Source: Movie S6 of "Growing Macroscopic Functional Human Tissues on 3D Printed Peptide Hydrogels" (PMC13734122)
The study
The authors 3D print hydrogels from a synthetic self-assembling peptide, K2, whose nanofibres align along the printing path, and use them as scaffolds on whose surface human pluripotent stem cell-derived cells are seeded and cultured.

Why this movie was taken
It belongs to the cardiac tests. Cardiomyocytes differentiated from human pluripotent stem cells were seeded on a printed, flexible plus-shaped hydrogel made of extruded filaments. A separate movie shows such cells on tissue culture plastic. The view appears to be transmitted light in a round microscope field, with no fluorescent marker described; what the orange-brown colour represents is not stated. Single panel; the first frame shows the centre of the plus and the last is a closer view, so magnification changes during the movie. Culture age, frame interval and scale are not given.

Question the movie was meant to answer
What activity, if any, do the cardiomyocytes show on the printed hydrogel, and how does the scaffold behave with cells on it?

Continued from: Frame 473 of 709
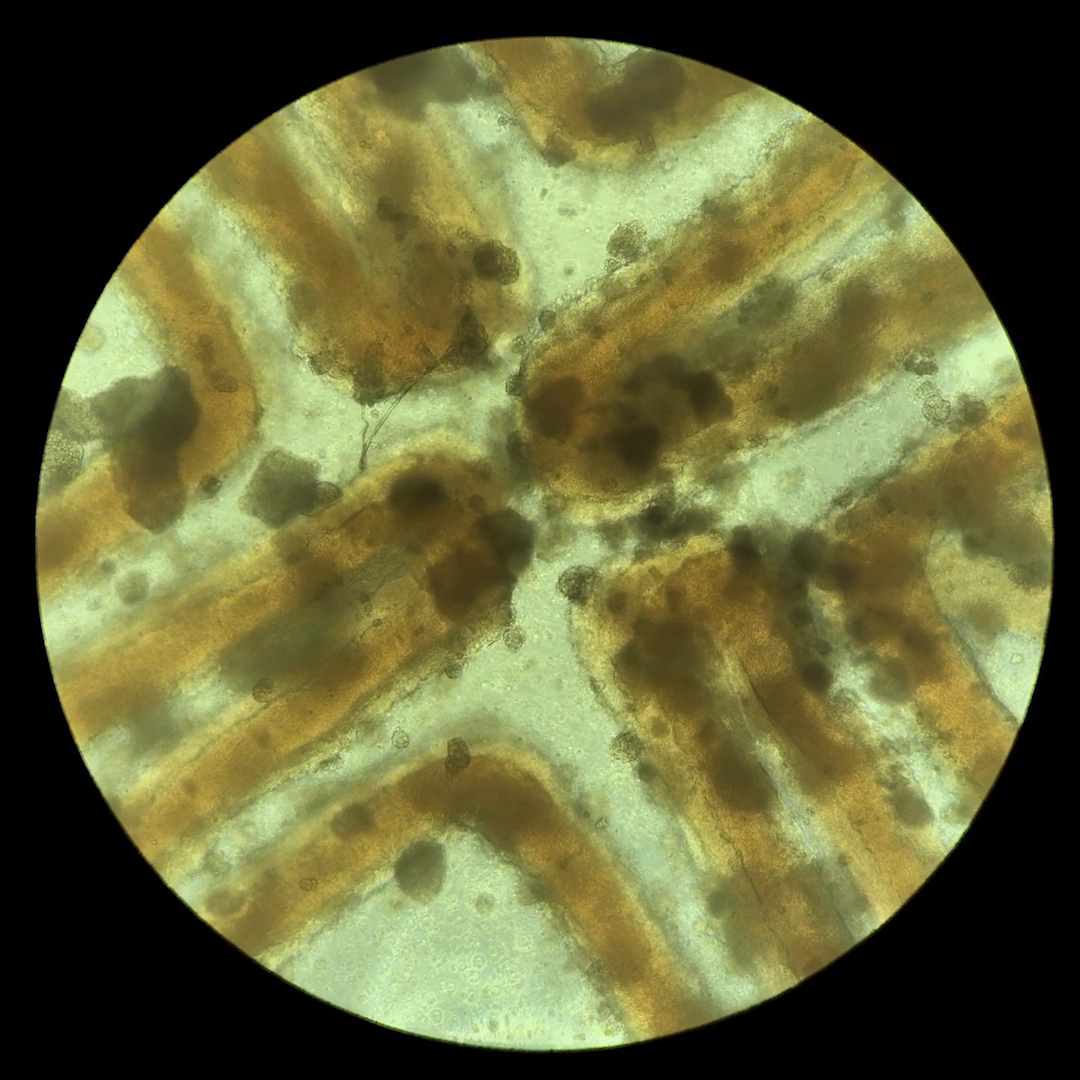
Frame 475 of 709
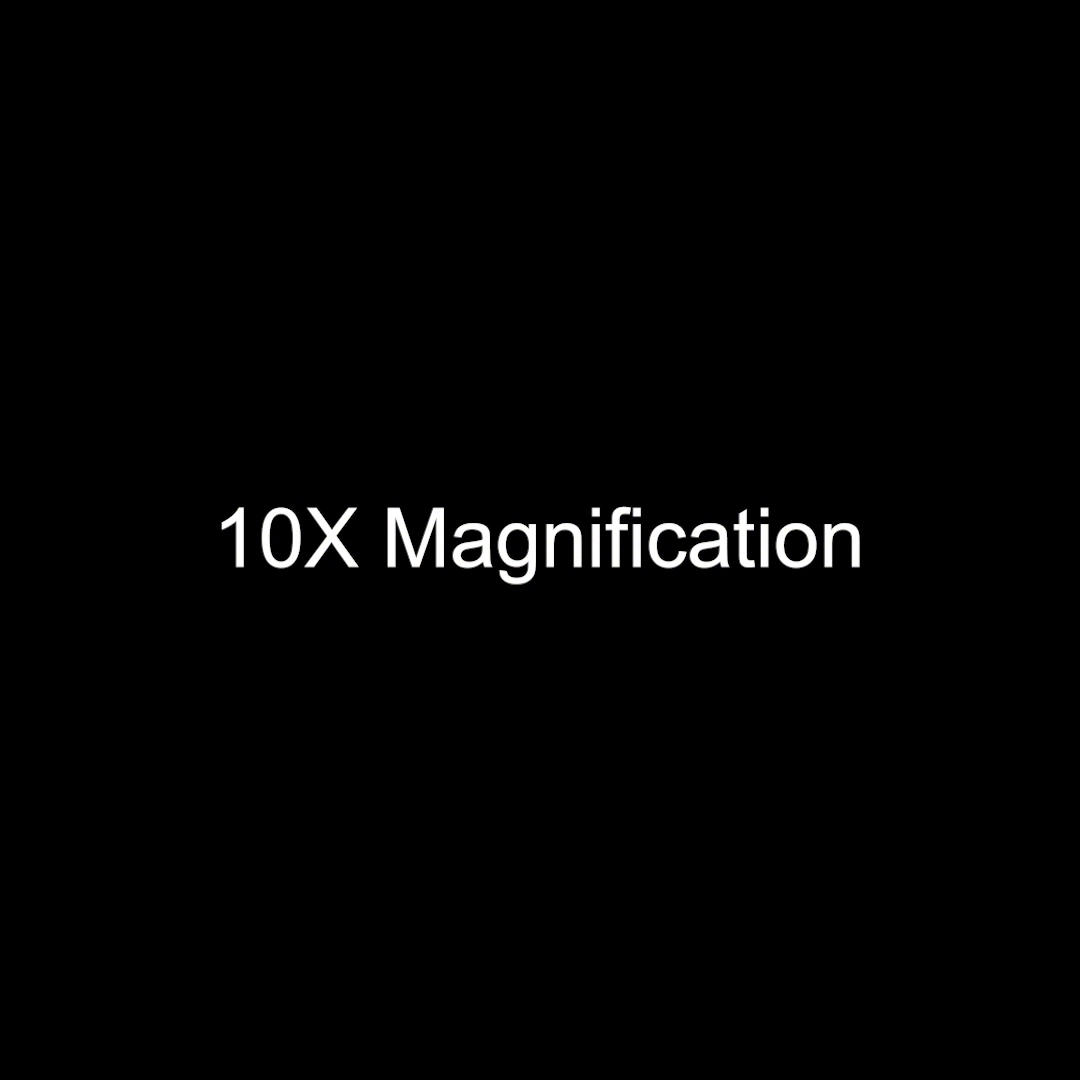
The cardiomyocytes are hidden by a title card reading "10X Magnification", so this step gives no evidence about their activity. The 4X view closes with the scaffold relaxed after four regular beats and at least two smaller contractions out of step with them.

At 10X, the same movement would cover two and a half times the distance in the image, so it may become possible to separate cells that shorten from cells that are merely carried. How a clump is held will matter: one gripping the gel over a broad area would contract almost isometrically, building tension with little movement, whereas cells spanning a gap could draw its two sides together. A cluster that moves without changing shape is being carried by the gel; a gap that closes while the tissue across it shortens would point to where the force is made.

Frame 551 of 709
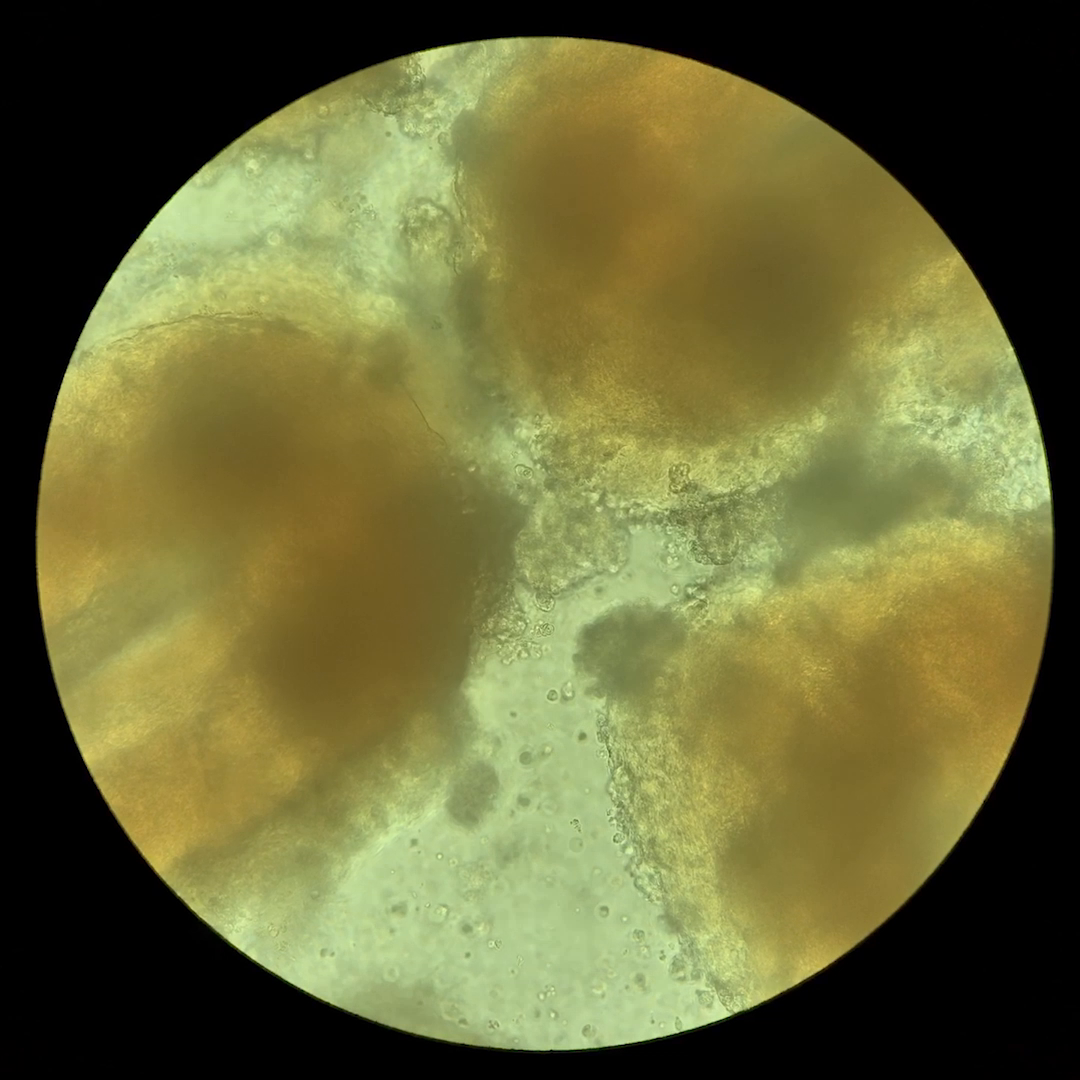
At 10X, individual rounded cells become visible among the cardiomyocyte aggregates, both along the gel edges and inside the gaps. They pack into a nearly continuous granular border beside the open channel, which strengthens the reading of the fringe as attached cells. Where three rounded gel lobes meet, a thin, pale cluster of cells and probably matrix spans much of the gap and touches more than one lobe. It could link them mechanically; electrical coupling would also need living cardiomyocytes joined by gap junctions.

Scattered round bodies in the open channel are probably unattached cells, some perhaps dead, along with debris. Few cells at the edges look spread or elongated, so there is little sign here that the nanofibres have aligned them. The dark zones over the lobes are out of focus, so gel thickness may add to the opacity I earlier credited to cell layers.

This first view after the cut cannot show beating; the thin bridge and the compact clump below it are the best places to look.

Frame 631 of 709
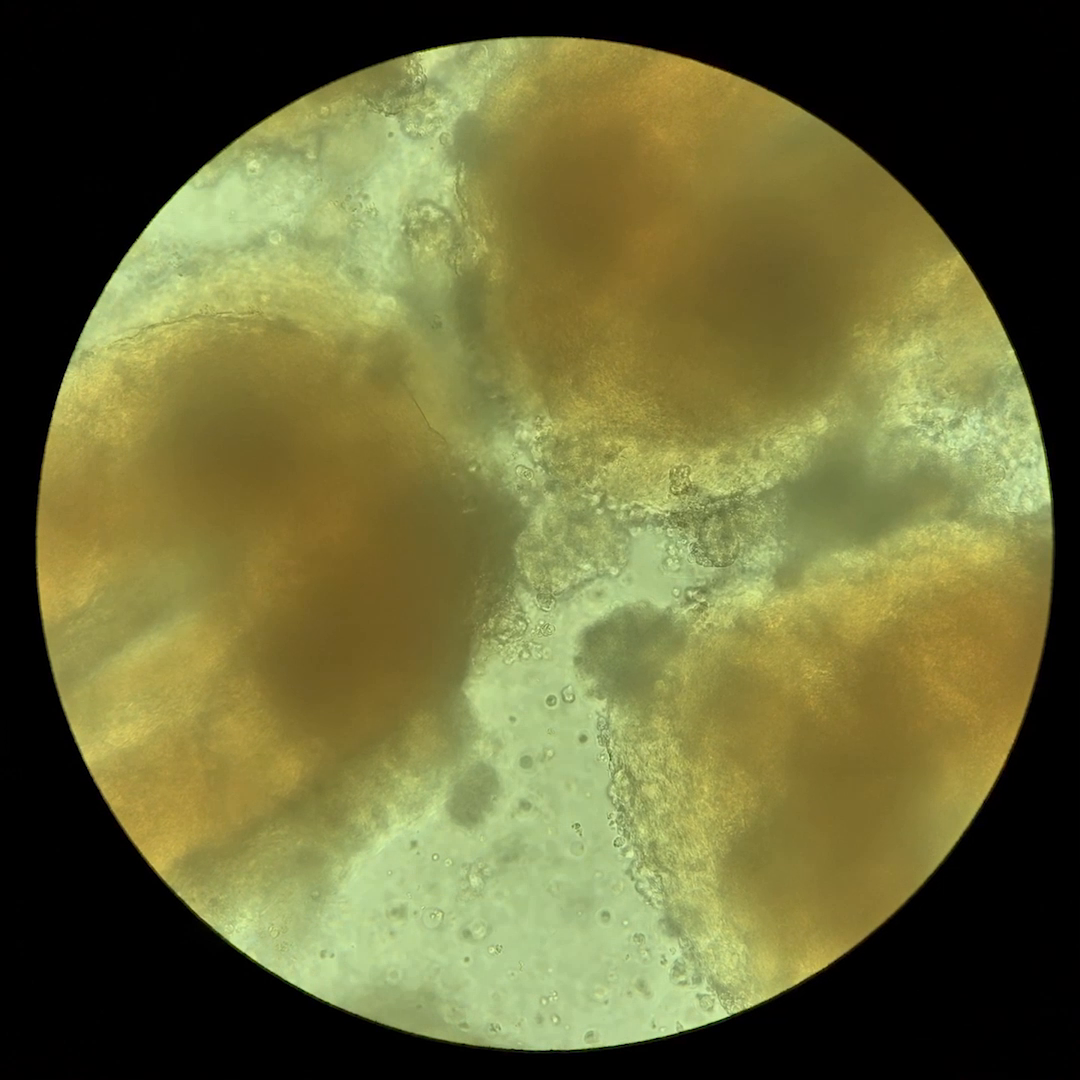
The cardiomyocytes beat strongly enough here to move a whole gel lobe. Starting near frames 556 and 603, the lobe on one side of the gap advances toward the bridge by about one cell diameter, holds for several frames and slides back. The thin bridge and the lobe above it shift the opposite way by roughly a quarter as much, so the two sides converge on the gap. The compact clump and granular border on the third lobe hardly move relative to each other, which supports their being attached to the same piece of gel.

The bridge itself shows little shortening in the plane of focus. The pull may therefore come from cells at another depth or farther along the arms, with the bridge mainly carried. The loose pair of cells beside the compact clump is pushed away from the bridge during each beat and comes back, so it reports medium displaced by the moving lobe.

A weaker movement near frame 582, about midway between the two beats, again suggests a second group of cells out of step with the first.

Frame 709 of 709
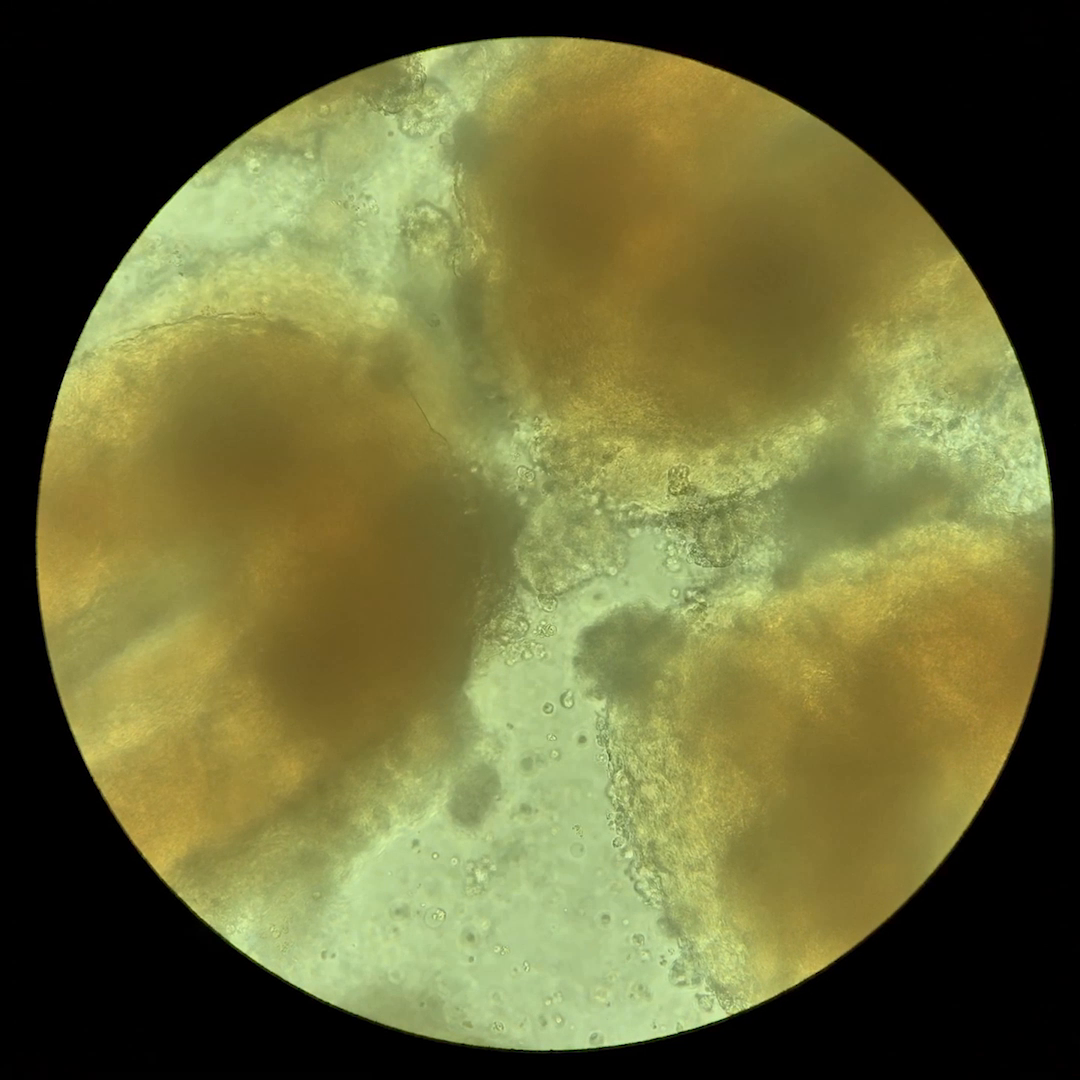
The cardiomyocytes go on beating, with two more strong contractions starting near frames 650 and 695. Each time the same gel lobe advances toward the bridge by about a cell diameter, the bridge and the upper lobe move slightly to meet it, and all of them return. The beats are about 45 to 47 frames apart, roughly 1.5 seconds if playback is 30 frames per second, somewhat slower than in the 4X view. The recordings are separate, and cooling on the microscope stage is one possible reason.

The weaker contractions recur near frames 637 and 691, about 54 frames apart. They fall later and later after the preceding strong beat, the last merging into the next one. That steady slippage supports two pacemaking groups over a single impulse with a fixed delay.

The loose pair of cells again moves out and back with the strong beats, following the displaced medium. The bridge dims and shifts in time with the lobe but scarcely shortens, so it cannot be singled out as the source of force. Force transfer to the gel is nevertheless clear, and the lobes show no lasting deformation.

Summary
Cardiomyocytes made from pluripotent stem cells can beat without stimulation: depolarisation admits calcium, sarcomeres shorten, and gap junctions can pass the impulse between touching cells. Here the cells sit on a plus-shaped K2 gel as aggregates on and between filaments, with a granular fringe of probably attached cells along the edges. They beat in all three views and move the scaffold. In the overview (frames 77–239), two opposite arms slide toward the junction four times, starting near frames 106, 147, 185 and 221, by about one-sixteenth of a filament's width, while clumps off the scaffold stay still and a loose particle only drifts. At 4X (317–473), filament turns close on the central gap near frames 330, 368, 406 and 444, carrying their clumps with them. At 10X (551–709), one gel lobe advances by about a cell diameter near frames 556, 603, 650 and 695, the bridge and upper lobe shift slightly toward it, and loose cells are pushed out and back. Beats are about 38 frames apart in the first two views and 45–47 in the last, or 1.3 and 1.5 seconds if playback is 30 frames per second. Weaker contractions with a different direction fall between the strong ones. The gel returns to its resting shape each time.

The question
The movie answers this well. The cardiomyocytes beat rhythmically on the printed hydrogel, and their force displaces it: opposite arms converge on the junction and recover with every beat. The arms start together within about two frames, so the main contraction is coordinated across the junction. The scaffold holds its cells and recoils elastically, with no lasting deformation over these short recordings. What remains open is which cells make the force, how large it is, and whether arms are linked by an electrical impulse or simply by a shared pull. Calcium or voltage imaging with traction measurement would settle these points.

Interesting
1. Two rhythms seem to share the scaffold. Weaker contractions, near frames 383 and 435 at 4X and 582, 637 and 691 at 10X, come 52–55 frames apart and slip steadily relative to the strong beats. Two groups with separate pacemakers is the likeliest reading, with moderate confidence; the overview signal is near the detection limit. In other work, separate human cardiomyocyte spheroids beat independently until mechanically coupled by compression [PMC8313529]. Calcium imaging of neighbouring arms, before and after cutting the gel between them, would test this.

2. Each moving arm slides inward almost as a unit, and most of the closing happens at the gap. Cells at or across the junction may therefore pull the arms together, although the in-focus bridge hardly shortens. I have moderate confidence in the pattern and low confidence in the source. Cutting the bridge while tracking the arms, or imaging calcium at several depths, would test it.

3. Most resolvable cells at the edges are rounded, with little sign of alignment along the filaments, yet force still reaches the gel. Aggregates gripping the gel may be enough to move it. I have moderate confidence in the rounding, but cells over the opaque gel are hidden. Confocal imaging of actin, sarcomeric α-actinin and focal adhesions over time, with and without added ligand, would show how the force is transmitted.

